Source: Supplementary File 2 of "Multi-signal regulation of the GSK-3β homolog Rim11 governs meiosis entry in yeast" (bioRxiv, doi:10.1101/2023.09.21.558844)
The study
The authors ask how starved diploid budding yeast (SK1) decide to enter meiosis, and how the kinase Rim11, the transcription activator Ime1 and its DNA-binding partner Ume6 are regulated.

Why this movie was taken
It follows three tagged proteins in the same living cell, in a microfluidic device at 25°C in sporulation (starvation) medium. Strain FW11243 has Rim11-mKOκ, Ume6-mTFP1 and sfGFP-Ime1 at their endogenous loci; its pIME1-NLS-mRuby3 nuclear marker is not shown. Top row, left to right: phase contrast, Rim11 (orange), Ume6 (blue), Ime1 (green); one cell is outlined. Bottom row: growing plots of cell size and nuclear fluorescence of each protein, presumably for the outlined cell. Images were taken every 12 min. The printed clock runs 1 to 90 "h" but the plots span about 18 h, so it probably counts frames. No scale bar.

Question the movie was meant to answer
How do the nuclear levels of Rim11, Ume6 and Ime1 change over time in a single starved cell, how do they relate in timing, and what becomes of the cell?

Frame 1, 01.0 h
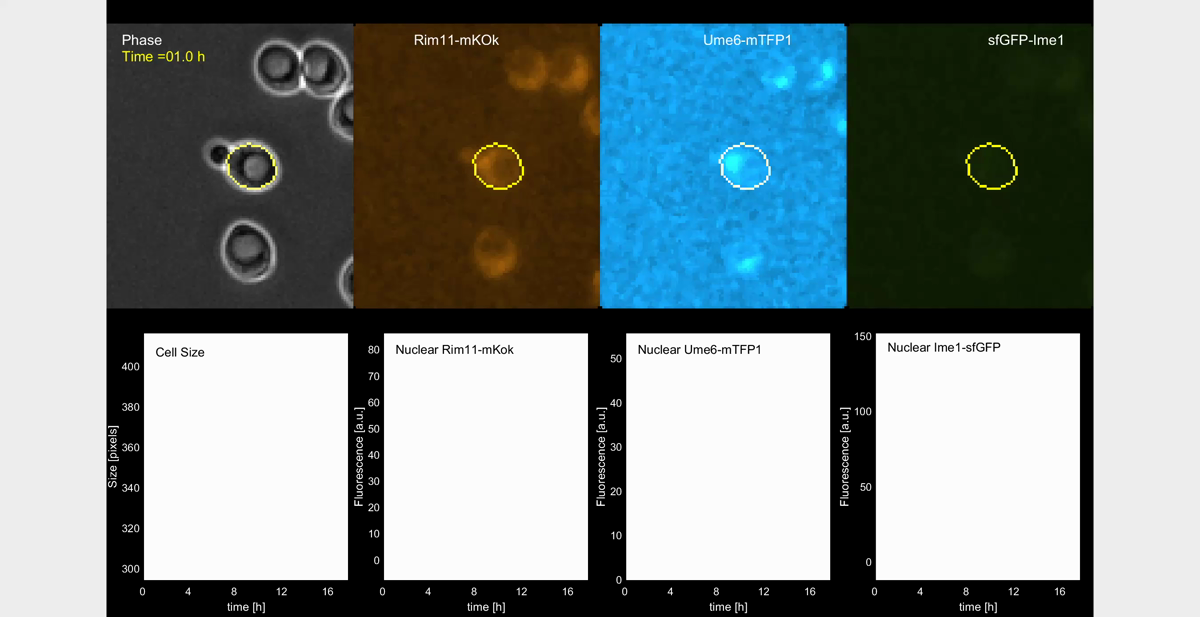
These are diploid budding yeast deciding whether to leave the mitotic cycle for meiosis, a choice that ends in four haploid spores if taken. Known from other work, Ume6 sits on the promoters of early meiotic genes and, in nutrient-rich cells, represses them with histone deacetylases. Starvation of a MATa/α diploid induces IME1. Ime1 has no DNA-binding domain of its own and must dock on Ume6 to activate those genes, and phosphorylation of both partners by Rim11 promotes the docking [PMC10550318]. Tagging all three in one cell asks whether the kinase, the DNA-bound partner and the activator accumulate in the nucleus together or in sequence, and whether the cell then sporulates.

At the start, the outlined cell has the DNA-binding partner in place but no detectable activator. Ume6 is concentrated in one compact spot, surely the nucleus, pressed to one side by the large round vacuole seen in phase. Rim11 is already brightest over that nucleus in this cell, about 1.7 times the cell average, although cytoplasm squeezed beside the vacuole could contribute; in the neighbours it forms a crescent around the vacuole. sfGFP-Ime1 is near background, so IME1 is probably not yet appreciably expressed. A small body attached near the nucleus is probably a bud, suggesting the cell has yet to finish its last division. The plots are still empty.

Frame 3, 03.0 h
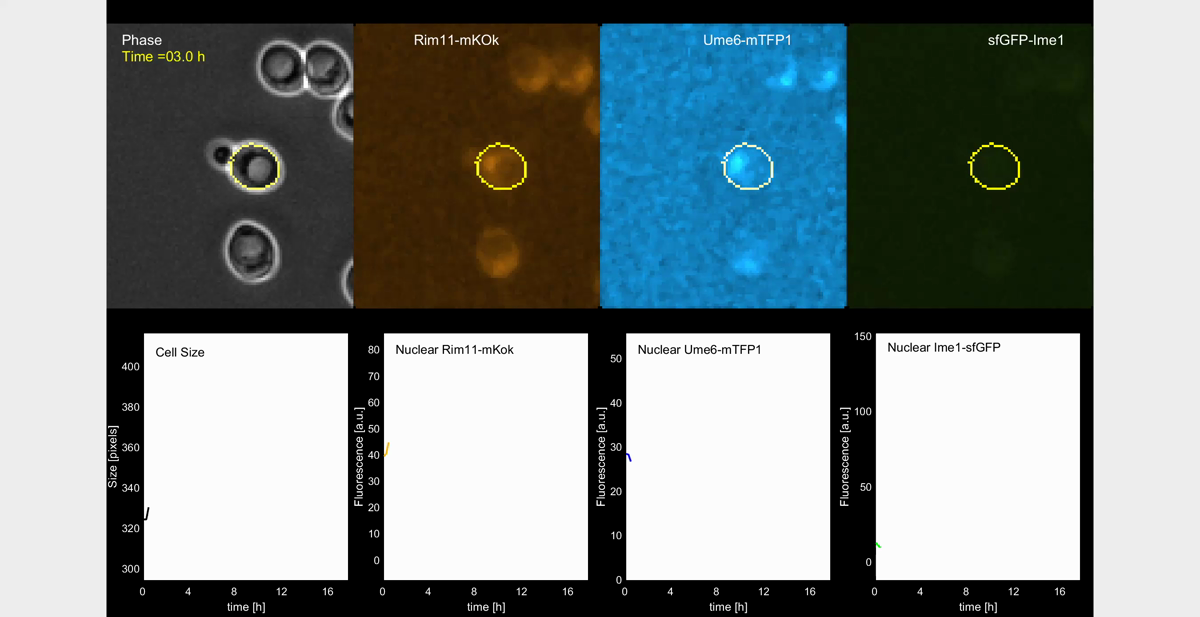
The cell is still waiting for its activator. Over these 24 min or so, its nucleus holds Ume6 and probably some Rim11, but almost no Ime1. The first plotted values put nuclear Ime1 near 10 on a scale reaching 150, close to background, so IME1 has probably not yet been induced appreciably. Ume6 stays in its compact nuclear spot at about 27-28 units; the dimming across its whole panel is a background change, because the spot keeps its brightness above that background.

Rim11 measures about 40-44 units and remains brightest where Ume6 sits. That suggests the kinase is already in the nucleus before Ime1, although cytoplasm squeezed beside the vacuole could contribute. Its small rise spans too few points to call a trend.

The attached small body has not visibly enlarged, which fits a bud stalled by starvation, though 24 min is short. The traces cover only about half an hour, supporting the view that the printed clock counts frames.

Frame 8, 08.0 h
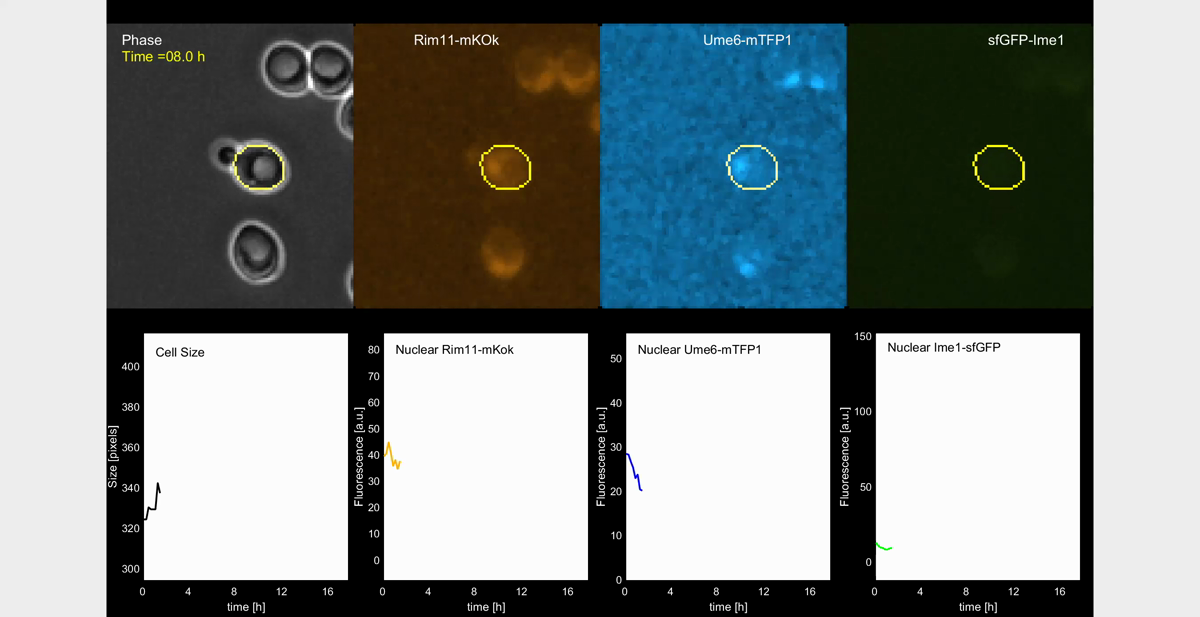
The cell is still in the pre-Ime1 phase, and over this hour its nucleus loses some Ume6 rather than gaining activator. Nuclear Ume6 falls from about 27 to 20 units, while Ime1 stays near 10, so this fall does not depend on visible Ime1 accumulation. The Ume6 spots of the three nearest neighbours keep their brightness above background over the same hour, which argues against bleaching and points to something in this cell, perhaps its stage in the division cycle. Other work disagrees on whether starvation destroys Ume6: one group reported partial destruction, while in SK1 cells it was stable through early sporulation [PMC8224235].

Rim11 returns from its brief peak near 44 to about 37, so the initial rise was not the start of accumulation. The kinase stays brightest beside the vacuole, over the Ume6 nucleus, so some of it is probably nuclear.

The presumed bud has not clearly grown, and the roughly 2.5% rise in measured size comes mainly from one jump, probably in the outline. The cell therefore shows no sign of resuming growth or committing to meiosis.

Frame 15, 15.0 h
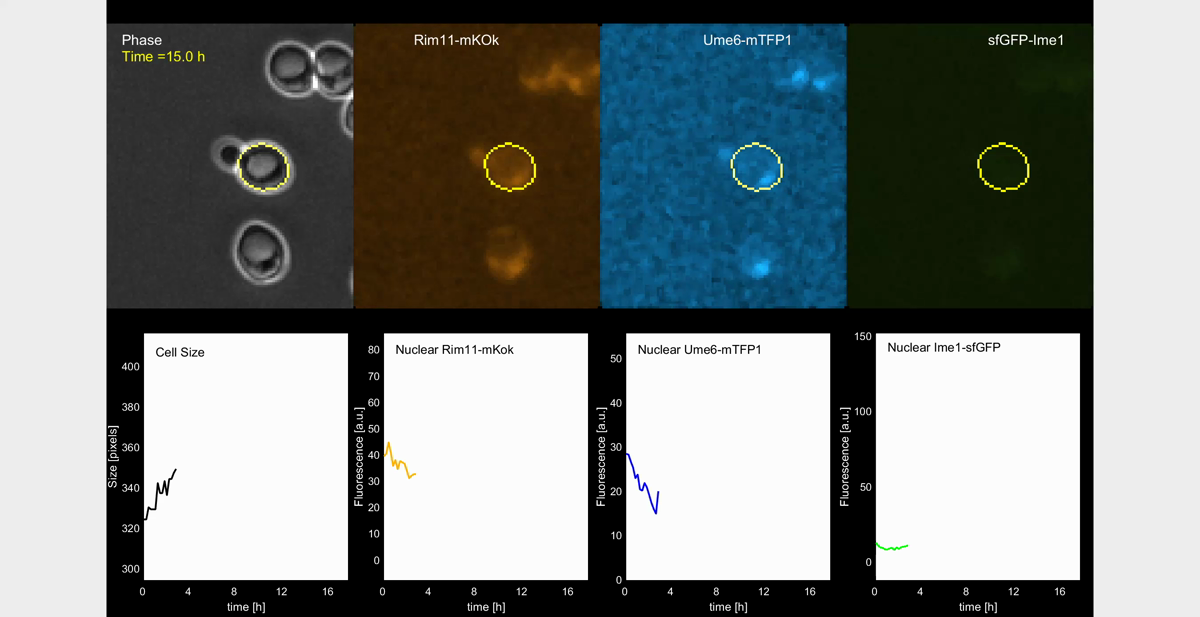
The outlined cell appears to be finishing its last mitosis before any meiotic decision. Ume6 stays in a single spot beside the bud until about clock 11. By clock 13 it marks two separated spots, a faint one in the bud and another at the far side of the mother, and both persist to clock 15. This fits anaphase, with the spindle pulling one chromosome set through the neck. Rim11 is also seen in the bud and near the mother's new Ume6 spot, so some of the kinase may accompany both nuclei.

The earlier idea of a stalled bud now looks wrong: the nucleus near the neck was probably awaiting division. Nuclear Ume6 dips to about 15 units, then rebounds to 20, perhaps because division shared out the protein or briefly upset the nuclear measurement; degradation need not explain it.

Rim11 drifts down to about 33 and Ime1 stays near 10, so division precedes any clear activator accumulation. Cytokinesis itself is not resolved.

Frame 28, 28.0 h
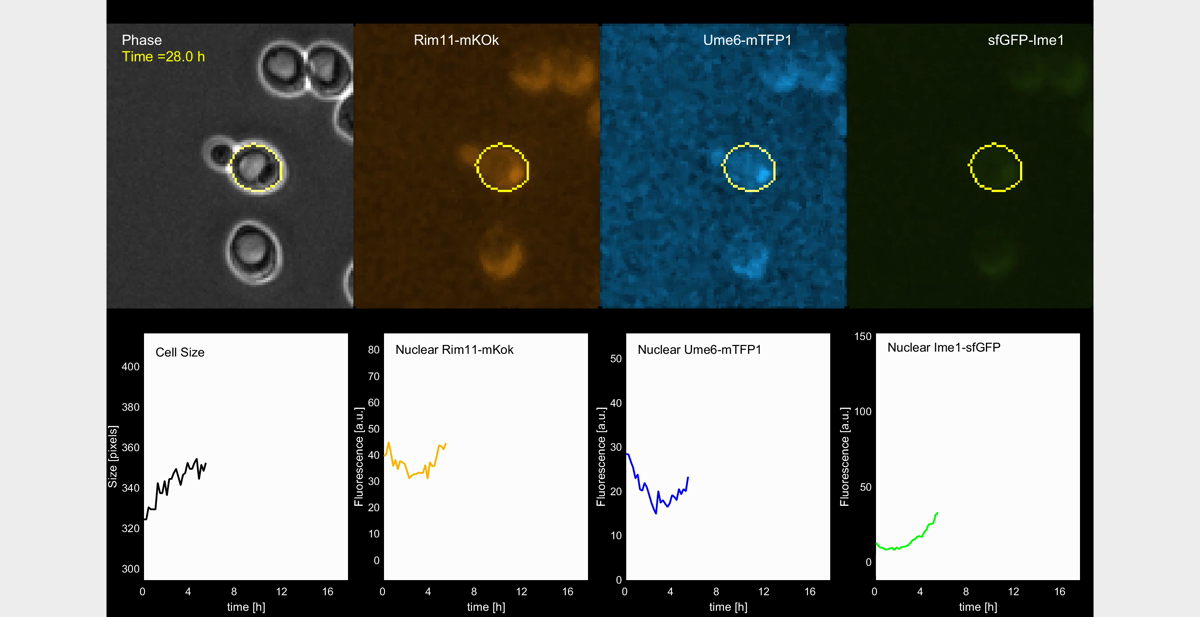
The cell has now begun to build up its activator after the apparent nuclear division. Nuclear Ime1 leaves its floor of about 10 units near 3 h on the plot axis and climbs with increasing slope to about 32 by 5.5 h, with a faint signal inside the outline. IME1 induction by starvation is the likely cause. In other work G1 cyclins restrain IME1, so exit from the last division may have helped, but this movie cannot test that.

Rim11 follows rather than leads: it stays near 33 until about 4 h, then rises to about 44. The compact Rim11 spot over the Ume6 nucleus brightens while the rest of the cell hardly changes, which supports nuclear enrichment, although the value only regains its early peak. Ume6 recovers more slowly, from 17 to 23, so its early fall was not a lasting loss; sfGFP bleed-through into the mTFP1 channel could add to this rise.

The neighbours now diverge. Around clock 24-26, three cells with little Ime1 lose their compact Ume6 spots and keep only a faint crescent around the vacuole, while the outlined nucleus keeps its spot. They may be losing Ume6 from the nucleus, though why they change together is unclear.

Measured size levels off near 350 pixels and no spores are visible, so meiotic commitment remains unproven.

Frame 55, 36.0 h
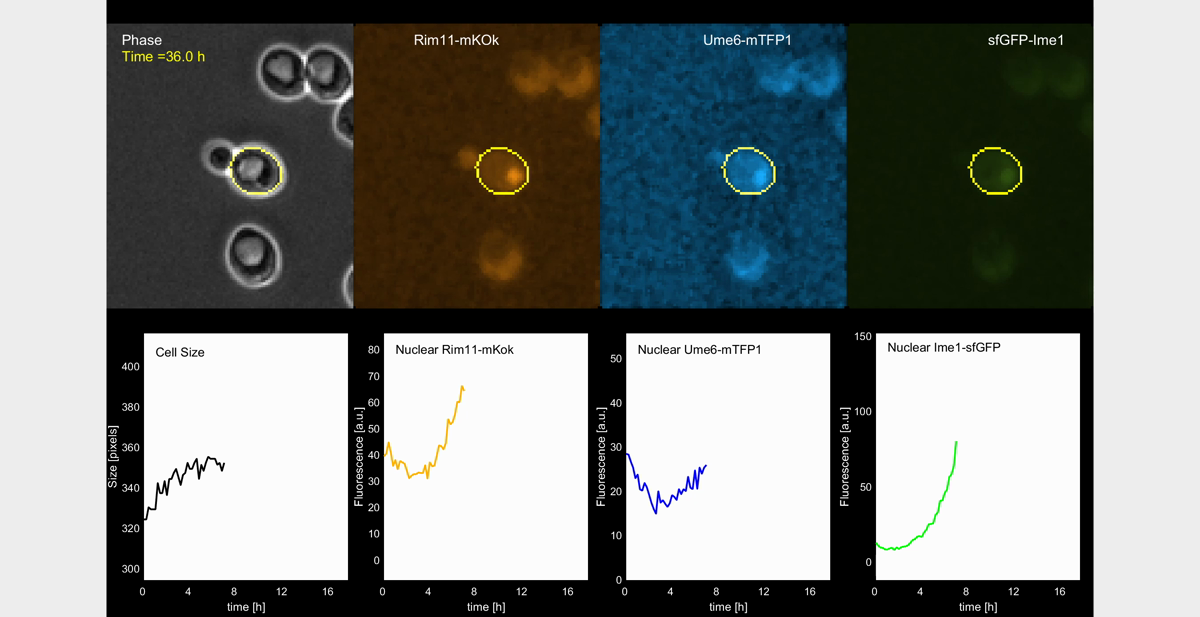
The cell is now gathering the kinase and the activator in the same nucleus, where Ume6 already sits. Over about 1.6 h, nuclear Rim11 climbs from 44 to about 66 units, well past its early peak, and condenses into a bright spot over the Ume6 nucleus. This firms up the earlier, tentative reading of nuclear enrichment. The neighbour below keeps its Rim11 in a diffuse crescent, so a shared illumination change is unlikely.

Nuclear Ime1 rises from 32 to about 80, and a faint spot now appears there. Since Ime1 binds Rim11 in other work, it may help retain the kinase in the nucleus, though extra Rim11 synthesis is also possible. Ume6 gains only about 3 units, so the activator and kinase are increasing relative to their DNA-bound partner.

The authors label clock 35 as the pre-meiosis I Rim11 peak. Rim11 then slips slightly while Ime1 jumps from about 63, which argues against bleed-through driving the Rim11 signal. The nucleus remains single.

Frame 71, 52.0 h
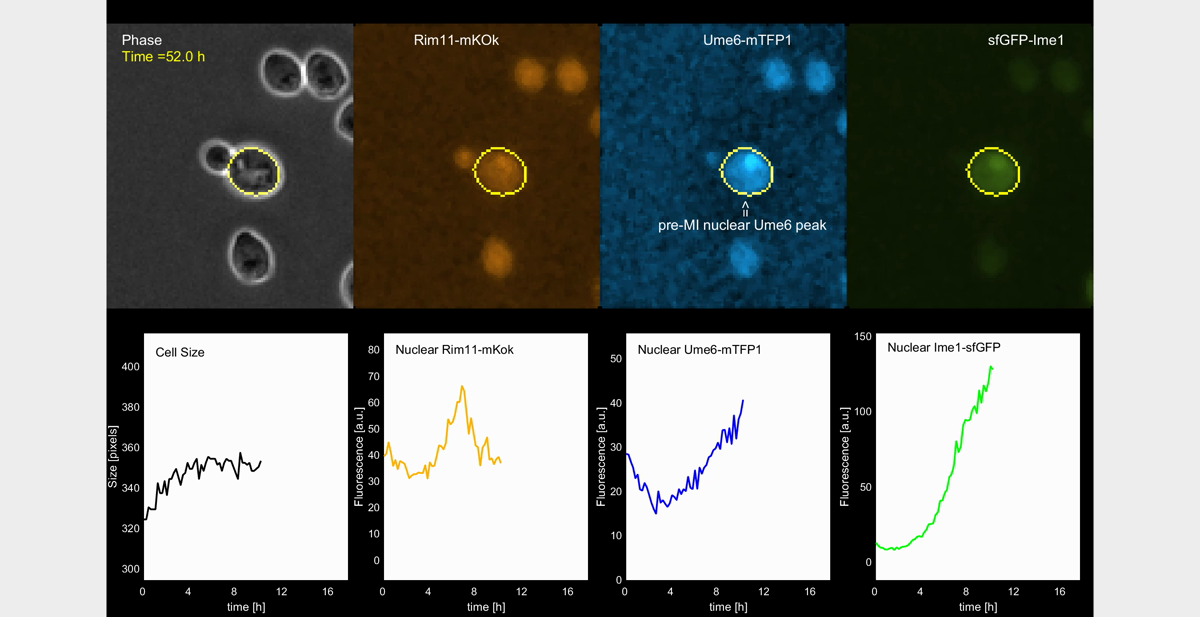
The cell's kinase now leaves its nuclear peak while the activator and its DNA-bound partner keep rising, so Rim11 peaks before the other two. Nuclear Rim11 drops from about 65 to 37 units, mostly within the first 1.5 h. Its spot weakens but does not vanish, while the signal in the rest of the cell rises and the whole-cell total does not fall. That favours redistribution to the cytoplasm over degradation, though a little sfGFP bleed-through could flatter the cytoplasm. Ime1 climbs from 78 to about 128 meanwhile, weakening my earlier idea that Ime1 retains Rim11 in the nucleus. Perhaps a Rim11 pulse is enough to phosphorylate its targets.

Nuclear Ume6 rises from 26 to 40, its labelled pre-meiosis I peak. In other work Ime1 raises UME6 transcription and Ume6 protein [PMC10550318], which fits. The haze around the spot rises in step with Ime1, so it is probably largely sfGFP bleed-through, but the compact spot supports real accumulation. The single spot shows no meiotic division yet.

The cell's round vacuole becomes irregular, probably remodelling, and its nucleus shifts from the cell edge. Three low-Ime1 neighbours collapse at clock 45-46: each shrinks and loses its vacuole within about one 12 min step, its Rim11 brightens, and Rim11 and Ume6 signals fill the whole cell. Vacuole rupture and death are likely, perhaps after a shared stress, but no viability marker tests this. The outlined cell keeps its size.

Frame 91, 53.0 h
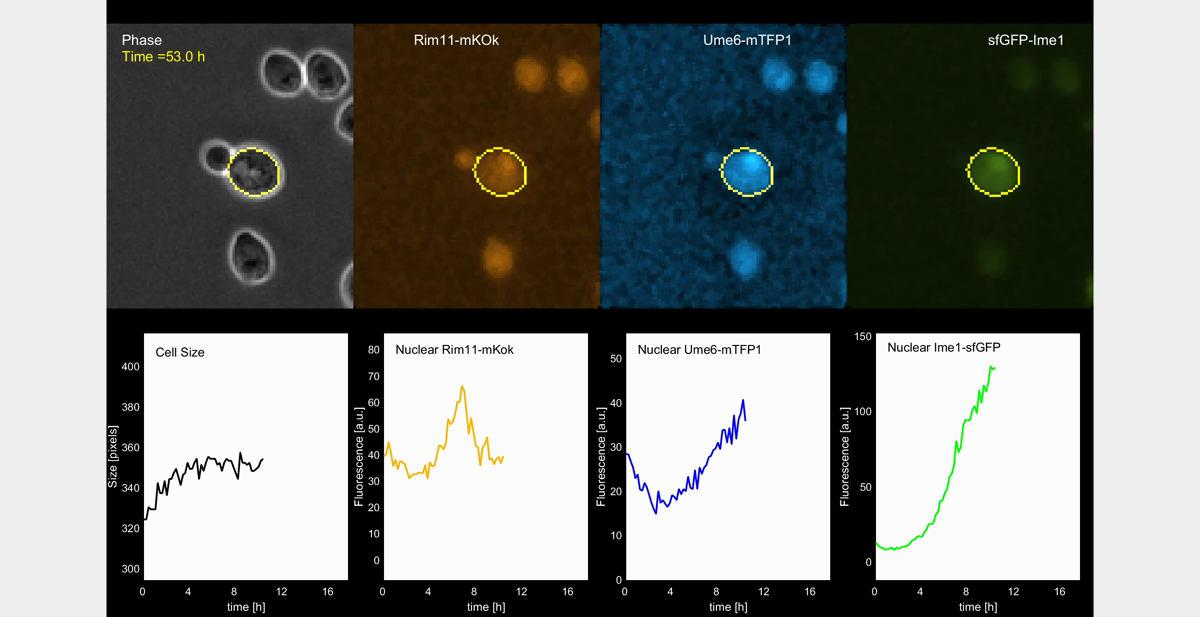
The cell may be just past its Ume6 maximum, but only one new 12 min time point has been added, so this is not yet a trend. Nuclear Ume6 slips from about 40 to 37 units and its spot looks slightly dimmer. The trace made similar dips on its way up, so only later points can show whether the protein is really being lost. In other work on SK1 cells, Ume6 rises at meiotic entry and falls only after prophase I [PMC10550318], so a true loss this early would mean the cell is already leaving prophase.

Ime1 holds near 128, so its steep accumulation has at least paused. Rim11 stays low at about 38-39, mostly cytoplasmic but still somewhat concentrated over the Ume6 spot. Ume6 and Ime1 have so far reached their highs together, after the Rim11 peak.

The Ume6 spot remains single and the cell's size is steady, so no meiotic division is visible.

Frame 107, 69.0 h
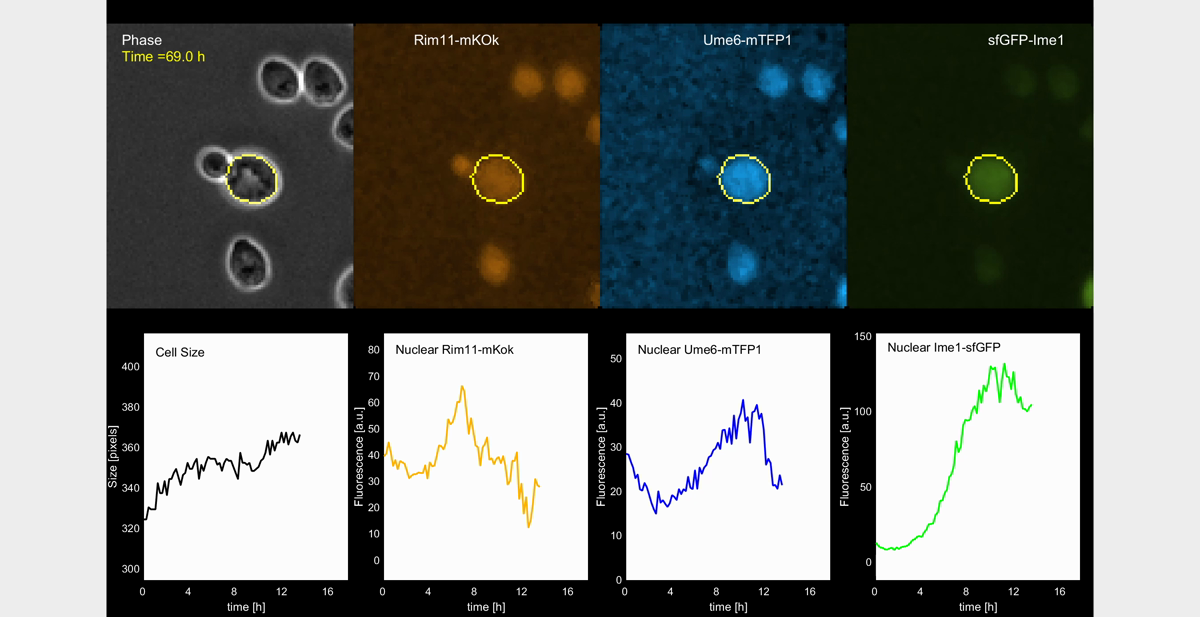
The cell is now losing the nuclear concentration of all three proteins, probably as it leaves meiotic prophase for the divisions. Nuclear Ume6 fluctuates between about 32 and 39 until about 11.5 h, then drops to about 21 by 12.5-13 h as its compact spot disappears. One earlier dip, at clock 55, hits all three traces together and is probably a measurement wobble. In other work Ume6 falls after prophase I under Ndt80 control and does not need Cdc20 [PMC10550318], which fits the fast fall. The haze elsewhere in the cell does not brighten as the spot goes and follows Ime1 closely, so it is probably largely sfGFP bleed-through and the Ume6 is more likely destroyed than dispersed.

Nuclear Rim11 starts falling slightly earlier, from about 40 to 13, then partly rebounds to 28. The whole-cell Rim11 signal stays level while the nuclear spot sinks to the cytoplasmic level, so the kinase is probably leaving the nucleus or being diluted as it divides. In a companion movie with a histone marker, nuclear Rim11 likewise reaches its low around meiosis I. Here no two nuclei are resolved. Ime1 loses about a fifth, from 128 to 104, becoming nearly evenly spread.

The measured cell size rises about 3-4%, and no spores are visible.

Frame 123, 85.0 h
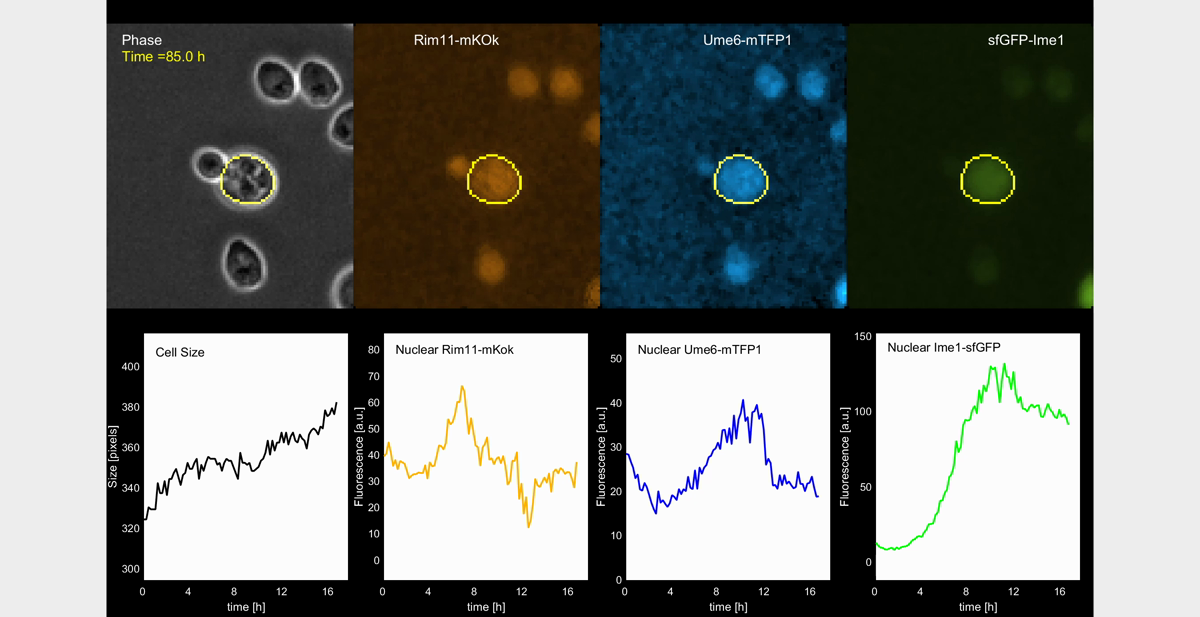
The cell has probably completed its meiotic divisions and is now starting to package spores, although individual spores are not yet resolved. Its interior, previously dominated by one irregular bright central region, becomes divided into several dark bodies separated by brighter gaps, most clearly from about clock 80. Vacuole fragmentation could look similar. Measured size gains about 4%, partly in a jump near clock 80 that may come from the outline. Slow swelling could also be real, because a sporulating cell in the companion movie enlarges by about 40% through meiosis despite starvation.

Ume6 stays near 20-23 units, ending about 19, with no compact spot returning over 3 h, so its loss from the nucleus is lasting. The Rim11 value recovers from 28 to about 33-35, with only a broad brightening of the cell centre and no compact spot, so it does not show a return to one nucleus. Ime1 declines slowly to about 92, also diffuse, and the nuclear mask may no longer be reliable.

The small attached daughter has gained Rim11 until it is nearly as bright as the mother, yet shows almost no Ime1 and no similar remodelling, so having the kinase alone does not bring on this fate.

